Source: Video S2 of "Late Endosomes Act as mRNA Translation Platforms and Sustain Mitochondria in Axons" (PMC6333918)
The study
The authors culture eye primordia from Xenopus laevis embryos (stage 35/36) and film the axons that retinal ganglion cells grow from them, testing how RNA granules, the translation machinery and endosomes relate to each other in the axon.

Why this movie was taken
It is part of the live imaging of a ribosomal protein together with endosome markers. Green is RPS3A-GFP, a tagged ribosomal protein, from plasmid electroporated into the eye. Red is RFP-Rab5a (early endosomes) or RFP-Rab7a (late endosomes), from RNA injected into the embryo. Overlap looks yellow or orange. Spinning-disk microscopy. The first and last frames show different axon segments at different magnifications, so the file appears to hold separate clips shown one after the other; which Rab is in which clip is not certain from these frames. A clock in seconds is printed (0.00 in the first frame, 59.22 in the last; it probably restarts between clips). Scale bars 2 µm. White arrowheads are the authors' pointers.

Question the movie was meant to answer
How are the ribosomal protein and the endosome markers distributed in the axon relative to each other, and how does each behave over about a minute?

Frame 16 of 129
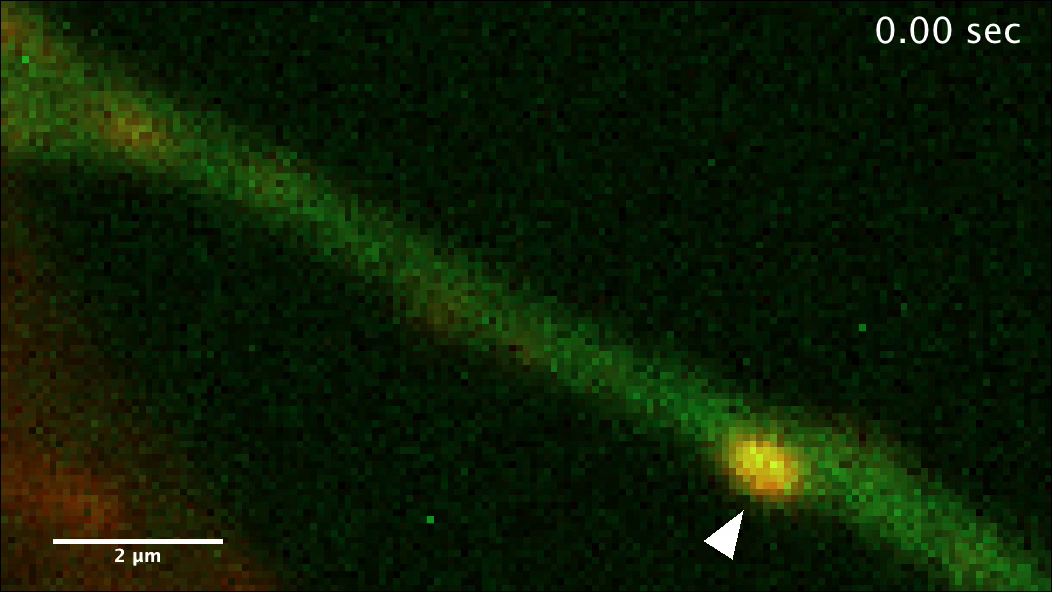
This is a stretch of retinal ganglion cell axon, the long process that carries an eye neuron's output toward the brain and can lie far from its cell body. Earlier work shows that such axons make some proteins locally, from delivered mRNAs and ribosomes. They also carry endosomes: Rab5a marks early ones, which receive internalised membrane and receptors, and Rab7a marks late ones, which mature toward lysosomes and travel along microtubules by dynein and kinesin. The title card just before this frame names RFP-Rab5a, so the Rab signal here reports early endosomes. The experiment asks whether ribosomal material associates with them and whether the two stay or move together.

At time zero, RPS3A-GFP fills the shaft diffusely, as expected for a plentiful small-subunit protein, and concentrates in one body about 1 µm long that is also strongly Rab5a-positive. The Rab signal leans toward one edge of this body, so ribosomal material may sit beside or on an endosome rather than inside it, though the offset is near the resolution limit. Fainter Rab patches elsewhere in the axon show no comparable RPS3A enrichment. A neighbouring structure carries Rab but little GFP, probably because the plasmid reached only some cells. One still frame cannot show attachment, and GFP alone cannot distinguish assembled or translating ribosomes from free RPS3A.

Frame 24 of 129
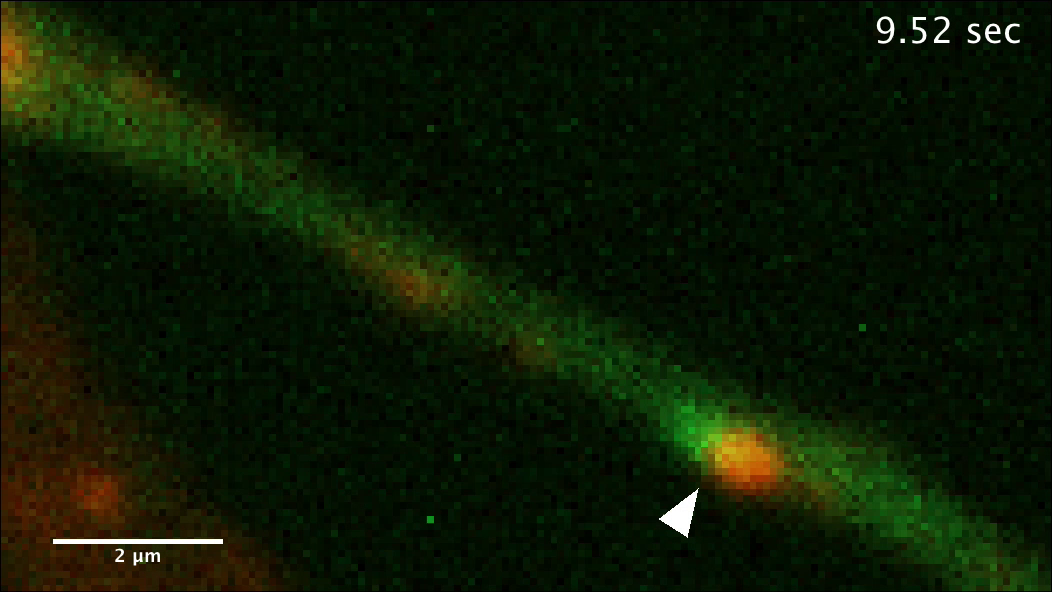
The ribosomal material and its endosome stay together for about eight seconds, then are suddenly offset. Until 8.33 s the RPS3A-rich body and the Rab compartment shift back and forth together by only a few tenths of a micrometre, as expected for cargo that is tethered, or pulled by opposing motors. By 9.52 s both have shifted the same way along the axon, but RPS3A further: its peak lies roughly 0.3 to 0.6 µm from the Rab peak, leaving the endosome with much less GFP.

RPS3A may be a distinct granule riding on the endosome's surface, now pulled to one side or beginning to detach. Alternatively, if the two channels were exposed in turn, one fast-moving body would appear split; the smeared GFP fits motion during exposure. Later frames should show whether they rejoin.

Fainter Rab patches elsewhere change position within seconds, still without comparable RPS3A enrichment, so this axon's endosomes are mobile and not all equally ribosome-associated.

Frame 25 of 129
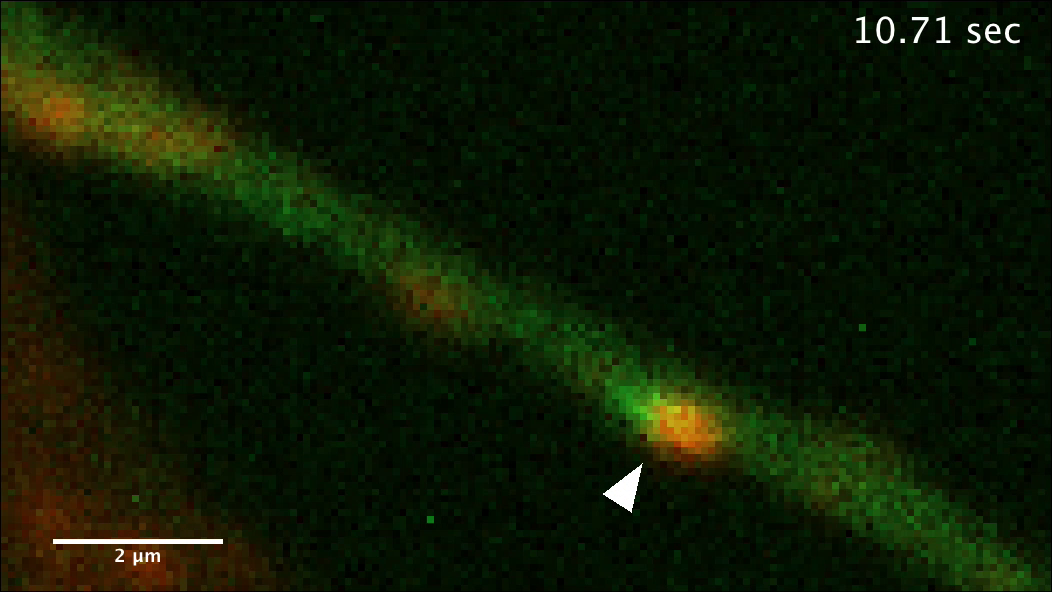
The endosome and its RPS3A-rich material are now travelling together along the axon. In 1.19 s the Rab peak moves about 0.9 µm, in the same direction as before, with RPS3A still at its leading side. A Rab patch about 3 µm ahead barely shifts, so this is selective transport rather than the axon sliding. A speed near 0.8 µm/s fits motor-driven movement along microtubules, but without knowing where the cell body lies, dynein and kinesin cannot be told apart.

The gap between the peaks does not widen during the run, staying near 0.3 to 0.5 µm, which weakens the idea that the ribosomal material was detaching. It may be a granule tethered to the endosome's front. However, at this speed, a half-second delay between channel exposures would displace the signals by about 0.4 µm, accounting for most of the gap. If timing is the cause, the lead should shrink when the pair pauses and flip if it reverses.

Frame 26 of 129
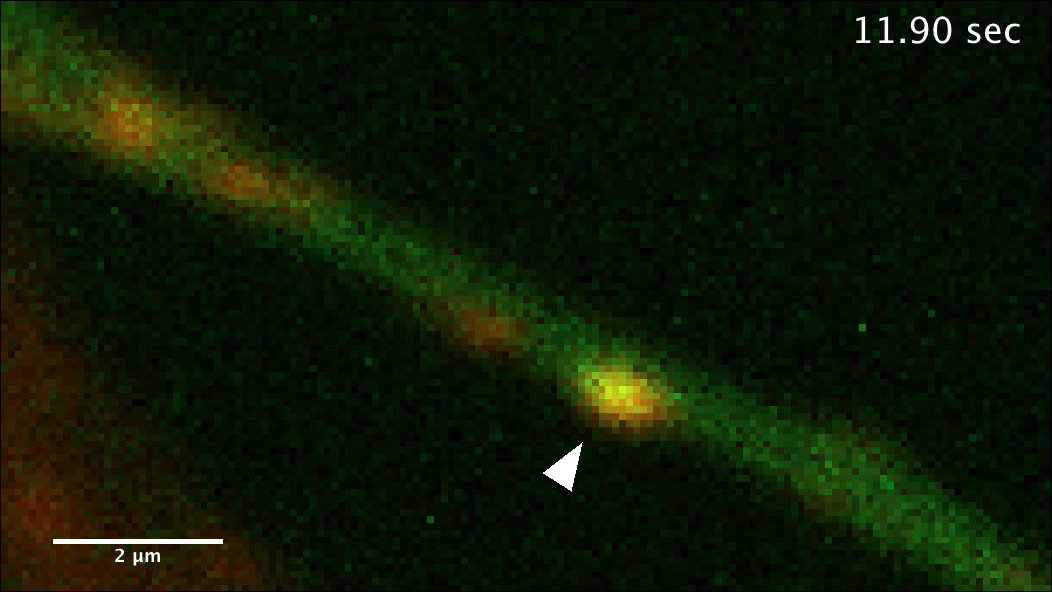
The endosome and its RPS3A-rich material come back together as the run slows. In 1.19 s the Rab peak advances about 0.8 µm but the RPS3A peak only about 0.5 µm, so they overlap almost completely. This argues against lasting detachment. It also fits the prediction that exposure delay made much of the lead: a single body that slowed just after the previous GFP exposure would look like this. A tethered granule that stalled while the endosome caught up remains possible. Rab still leans slightly toward one edge, as before the run, so a small real offset may persist.

The fainter Rab patch ahead now moves about 0.8 µm the opposite way, nearly halving its distance to the pair, and patches beyond it shift similarly. This axon therefore carries Rab compartments in both directions at once, probably by opposing motors, although the similar shifts could include local shaft movement. The patch ahead still shows no comparable RPS3A enrichment.

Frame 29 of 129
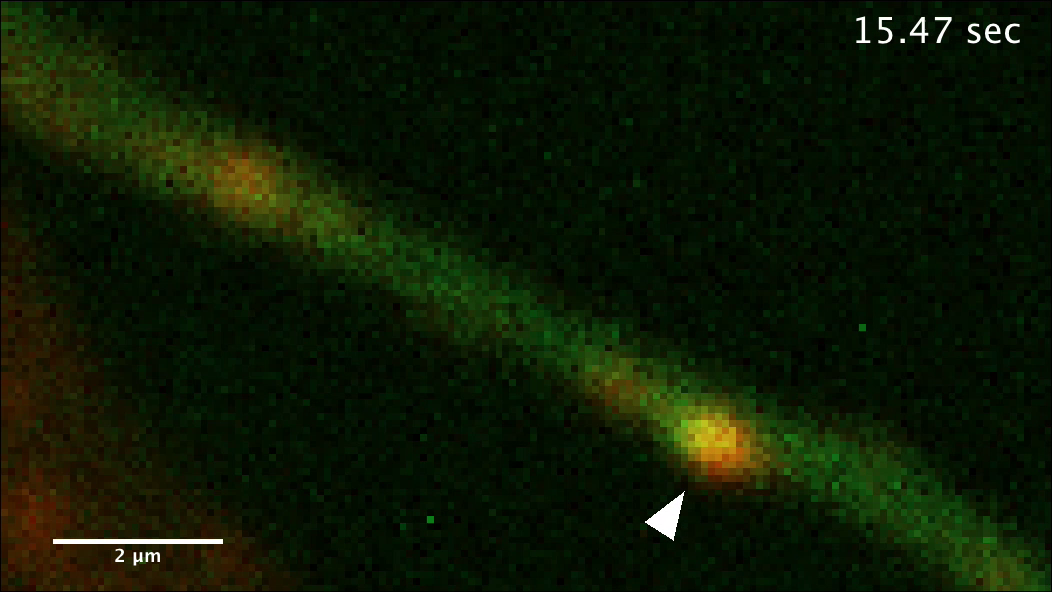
The endosome and its RPS3A-rich material pause, then reverse together. By 13.09 s they have barely moved; by 14.28 s RPS3A leads Rab by about 0.7 µm on the opposite side from before, and by 15.47 s the Rab peak has advanced about 1.4 µm that way, with the two overlapping again. Reversal within seconds at over 1 µm/s fits opposing motors on one cargo, or a switch between them.

The lead shrank at the pause and flipped with direction, as predicted if Rab is exposed before GFP, so the splits are probably timing rather than detachment. A granule pulling its endosome is less likely but not excluded.

Fainter Rab patches behind the pair travel the same way at unequal speeds, roughly 0.4 to 1.2 µm/s, while a thicker stretch of shaft ahead stays nearly fixed. That favours transport within the axon over the shaft movement considered earlier. None of these patches gains an RPS3A focus like the pair's.

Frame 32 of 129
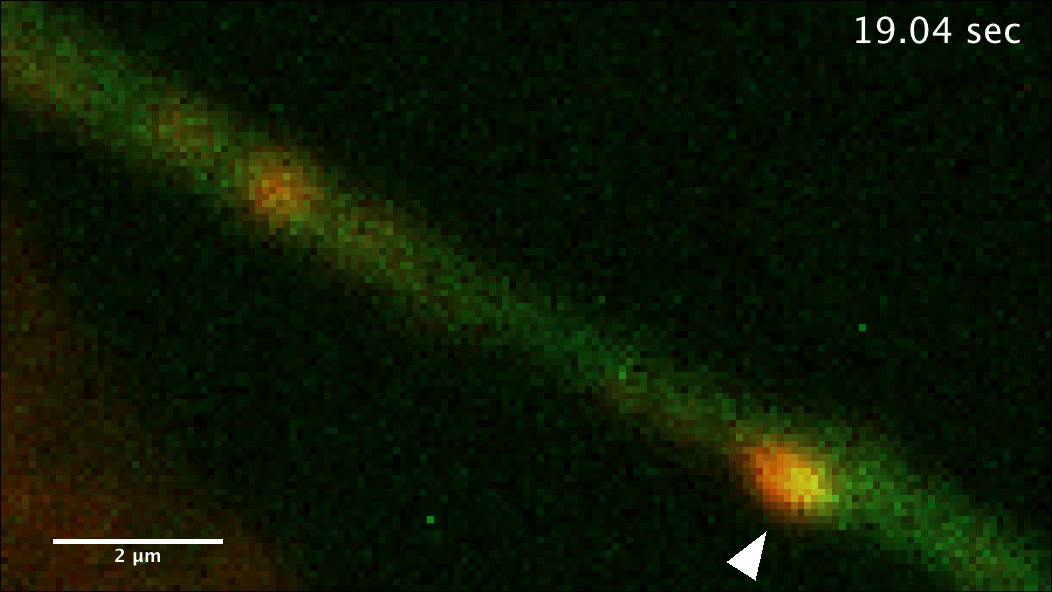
The endosome and its RPS3A-rich material slip back about 0.4 µm by 16.66 s, then resume their run, the Rab peak advancing about 0.2 µm by 17.85 s and another 1.0 µm by 19.04 s, into the thicker shaft. Two direction changes in under four seconds, with the final step near 0.8 µm/s, fit opposing motors competing on one cargo.

The RPS3A offset anticipates each move: it sits slightly on the backward side at 15.47 s, streaks forward and leaves the Rab body GFP-poor at 17.85 s just before the long step, and still leads by about 0.3 µm at 19.04 s. This strengthens the reading that GFP is exposed after Rab, so the body is split by timing while its ribosomal material stays attached.

A fainter Rab patch behind follows the back-and-forth at first, then becomes diffuse. A brighter one farther back shifts only 0.1 to 0.3 µm per frame, often oppositely, so the whole shaft is not sliding. Neither acquires an RPS3A focus like the pair's.

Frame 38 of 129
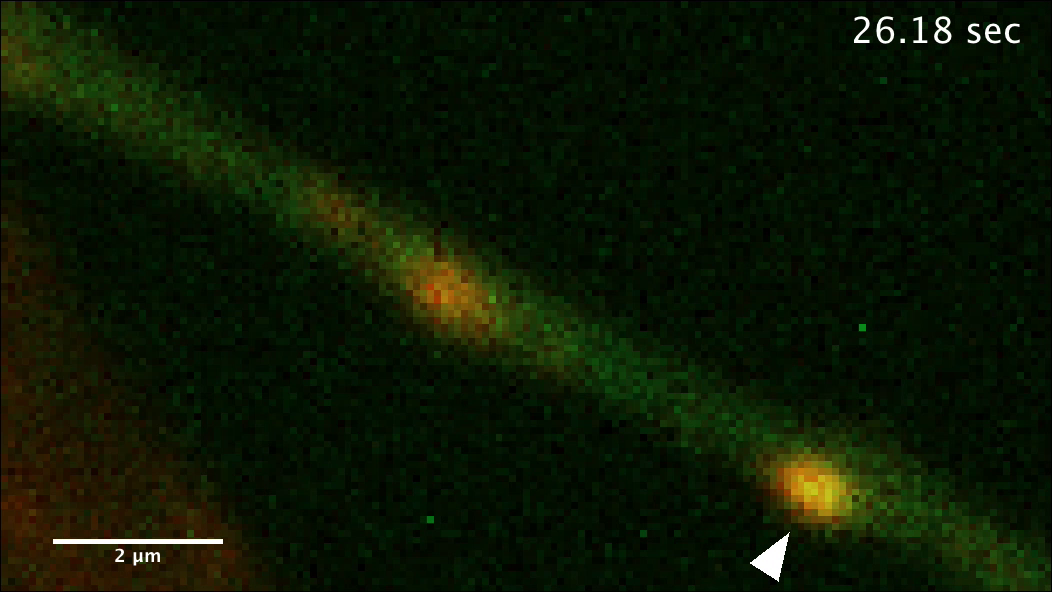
The endosome and its RPS3A-rich material overshoot, slip back and then nearly stall, still together. Rab advances about 0.4 µm by 20.23 s, while RPS3A already lies on its backward side; by 21.42 s Rab has moved back by a similar amount. From 22.61 to 23.80 s the pair barely moves and the signals overlap almost fully, then it creeps forward by about 0.2 µm per frame. RPS3A again foreshadows the reversal and the offset closes at rest, supporting later GFP exposure and persistent association. The stall may reflect balanced motors or local tethering in the thicker shaft.

The brighter Rab patch farther back, almost idle until 22.61 s, now accelerates to about 0.6 to 0.7 µm/s toward the pair, cutting their separation from about 7 to 5 µm. It carries a weaker RPS3A peak that travels with it, about 40% as strong as the pair's. RFP spillover could supply part of this, but not its slight lead in the direction of travel. Ribosomal material may therefore load these compartments to different degrees.

Meanwhile, a faint patch between them moves the opposite way, at roughly 1 µm/s between 22.61 and 23.80 s, and a similar one lies just beyond the brighter patch by 26.18 s, so it may have passed. Each cargo thus appears to be controlled individually.

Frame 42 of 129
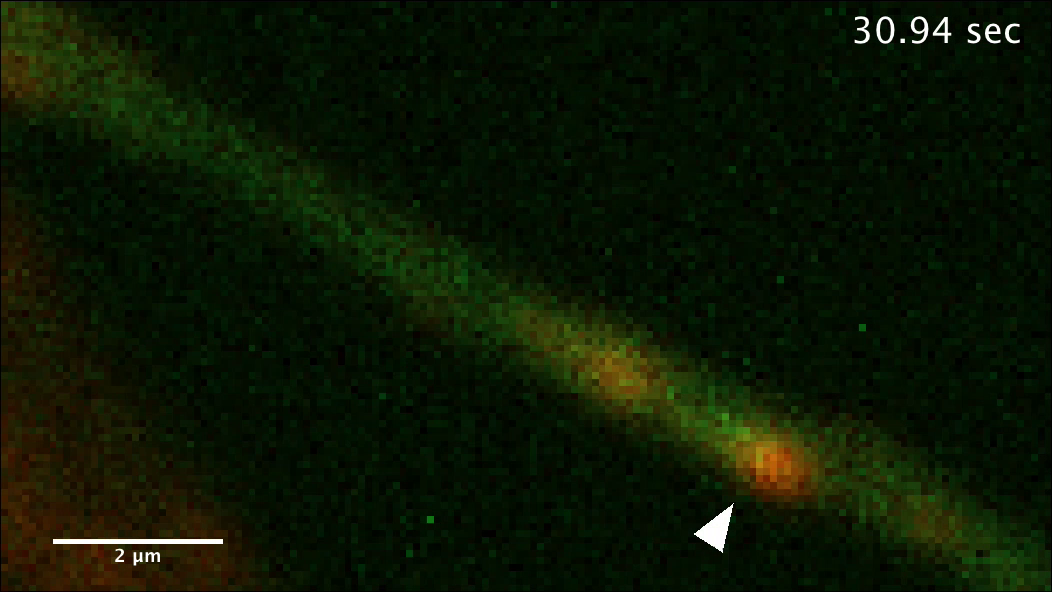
The endosome and its RPS3A-rich material creep forward, stop, then reverse toward an approaching neighbour. Rab advances about 0.4 µm by 28.56 s and barely moves by 29.75 s, when RPS3A already streaks out roughly 0.5 µm on its backward side. By 30.94 s the Rab peak has run about 0.9 µm that way, past where the streak was, with RPS3A still leading. The near-stall therefore did not anchor the cargo; its motors probably stayed engaged and the balance tipped. RPS3A again marks the coming move, which favours later GFP exposure over detachment, although a granule pulled ahead on a tether would look similar.

The brighter Rab patch behind keeps moving forward, steadily at about 0.5 µm/s, slower than before. Their opposite motion cuts the separation from about 5 to 2 µm within one shaft, evidence for independently driven cargoes. They have not met, and the patch keeps its own weaker RPS3A peak, well below the marked one's.

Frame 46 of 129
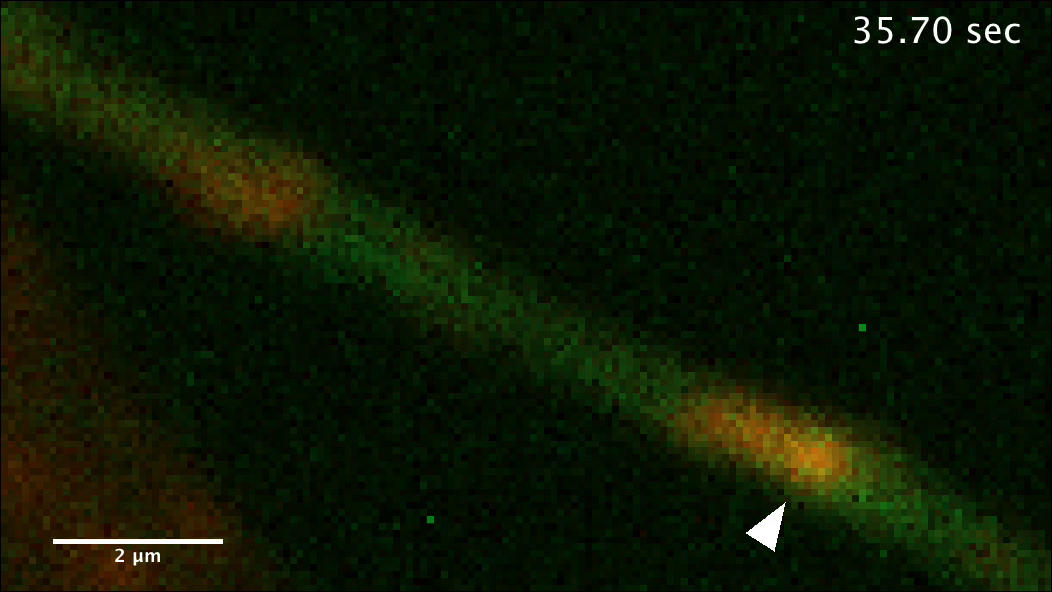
The marked endosome and its RPS3A-rich material run into the approaching Rab compartment, turn around, and travel forward beside it. The Rab peak runs back about 0.9 µm by 32.13 s, closing the gap to roughly 1 µm. It then reverses, gaining about 0.2, 0.5 and 0.6 µm in successive frames while the neighbour also advances. By 34.51 s the two nearly merge, but two peaks about 1 µm apart are distinguishable again at 35.70 s, so this looks like contact or close passage rather than completed fusion. Tethering to a forward-moving neighbour could have tipped the motor balance, but the marked endosome has also reversed alone.

RPS3A stays concentrated on the marked endosome. It shifts toward the forward side by 32.13 s, before Rab reverses, again fitting later GFP exposure. The neighbour carries some GFP, but transfer cannot be judged while their signals overlap.

Another Rab patch follows from farther back at about 0.7 to 0.9 µm/s in the later frames, without a comparable RPS3A focus.

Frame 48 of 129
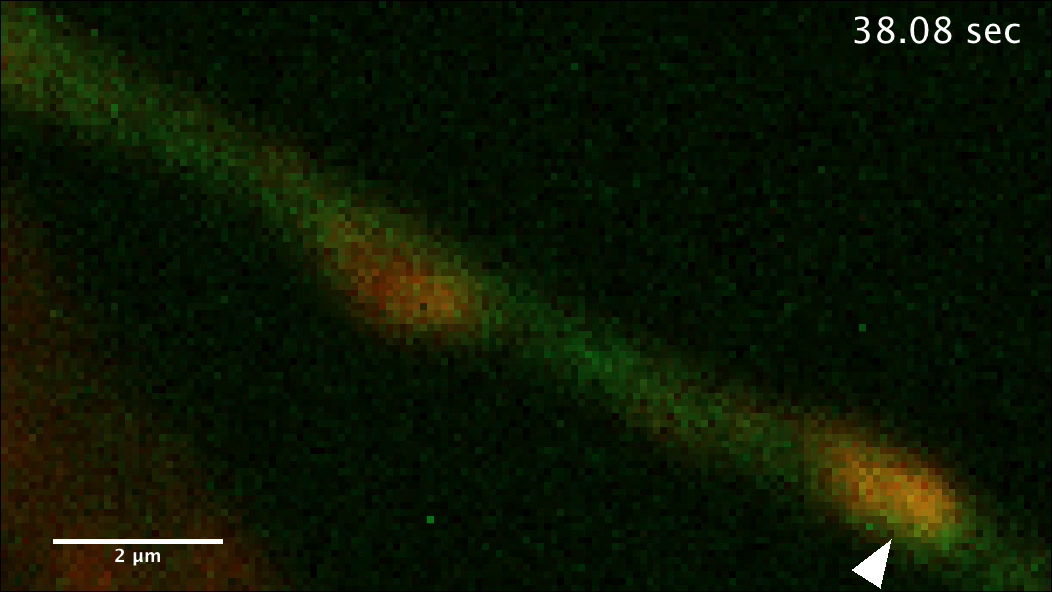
The marked endosome and its RPS3A-rich material keep moving forward after the encounter, now in one compact Rab-positive body with their neighbour. The Rab peak advances about 0.8 µm by 36.89 s, then about 0.5 µm by 38.08 s. RPS3A leads slightly during the faster step and overlaps more fully in the slower one, as later GFP exposure predicts, so the association has survived the collision.

The two Rab peaks, about 1 µm apart at 35.70 s, are no longer clearly separable by 38.08 s. The compartments may be tethered and pulled together, or may be fusing; only a later separation would tell. A faint Rab patch lags about 2 µm behind at 36.89 s and then dims, so part of the neighbour may have been left behind.

The trailing Rab compartment surges about 1.7 µm forward, then slows to roughly 0.4 µm in the next frame. The shaft swells around it, and the swelling travels with it, probably because bulky cargo stretches a thin axon. It still carries no comparable RPS3A focus.

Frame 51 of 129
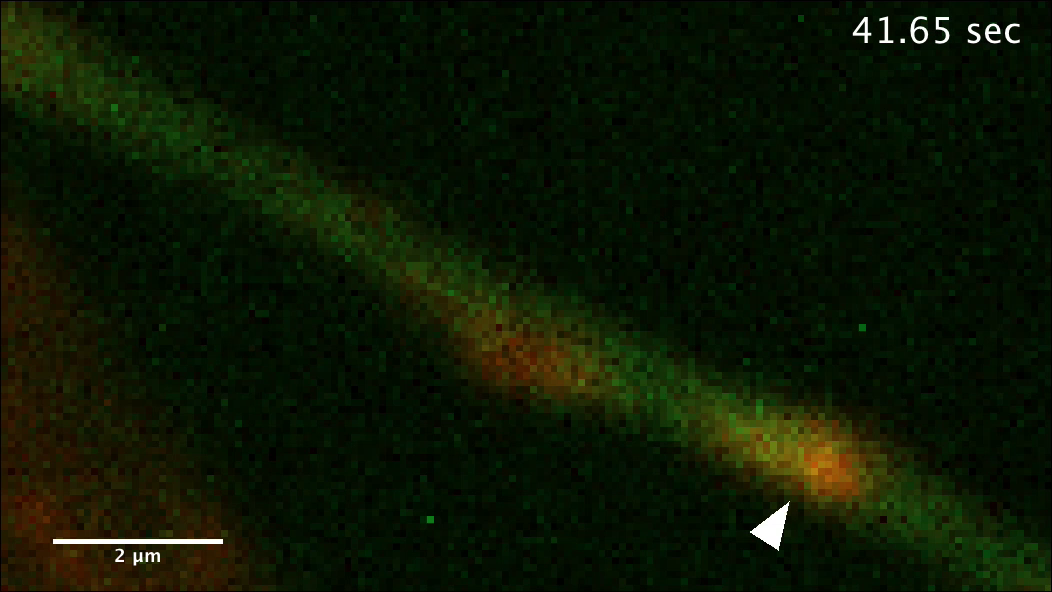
The marked endosome and its RPS3A-rich material nearly stall, then run backward together toward the trailing compartment. Rab creeps about 0.3 µm forward by 39.27 s and shows little net movement by 40.46 s, when RPS3A already lies about 0.7 µm on its backward side. By 41.65 s the Rab peak has run back about 1.2 µm, past where RPS3A had been, with RPS3A still leading by a similar distance. This again fits later GFP exposure and a reversal driven by opposing motors.

No distinct Rab peak stays behind or continues forward, so the neighbour that joined earlier probably reversed too, as tethered or fusing cargo would. Yet the RPS3A-rich side also carries some Rab, so two unlike compartments beginning to slide apart cannot be excluded.

The trailing compartment pauses until 39.27 s, then advances at roughly 0.6 to 0.7 µm/s, its bulge travelling with it. Their separation falls from about 6 to 4 µm, again showing independent control, and it still lacks a comparable RPS3A focus.

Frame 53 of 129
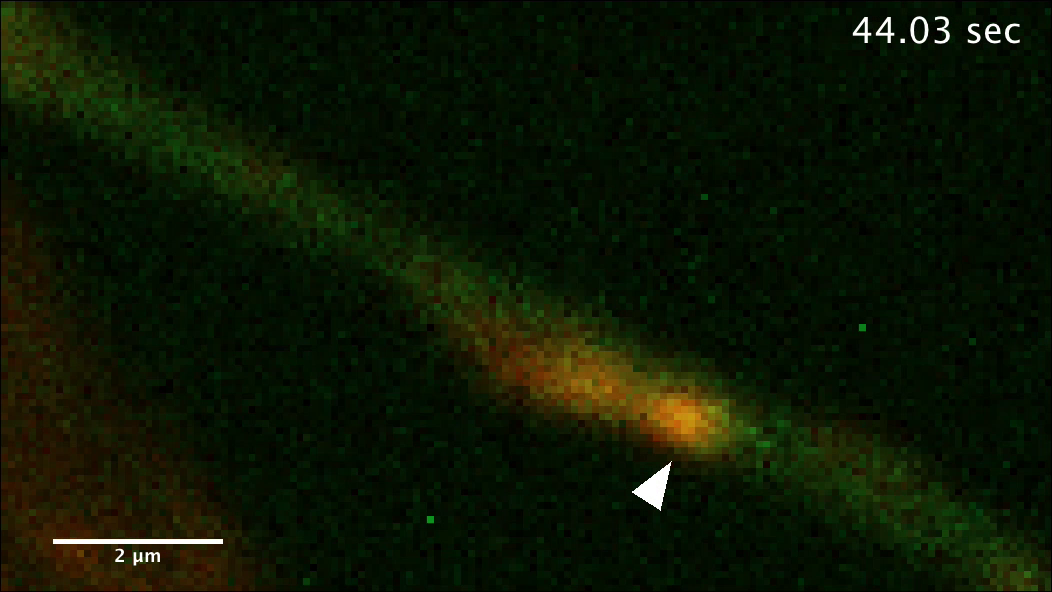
The marked endosome and its RPS3A-rich material run back together and reach the trailing compartment. The Rab peak covers about 1.3 µm by 42.84 s (over 1 µm/s), then only about 0.5 µm by 44.03 s. RPS3A still leads by roughly half a micrometre during the fast step, but overlaps Rab almost fully as the run slows. This again fits later GFP exposure and argues against two unlike compartments sliding apart.

The trailing compartment advances little, so the marked endosome does most of the closing, from about 4 to 1.1 µm. Their signals now touch but keep separate Rab peaks: contact or crowding, not demonstrated fusion. The trailing compartment looks elongated and richer in GFP, which may reflect overlap, or a component shed by the pair, rather than transfer.

The thicker stretch the pair has left shows only the faint, diffuse Rab it already had before the pair moved through, so nothing here suggests that part of the joined neighbour stayed behind. It probably travelled back with the marked endosome and now lies in this cluster.

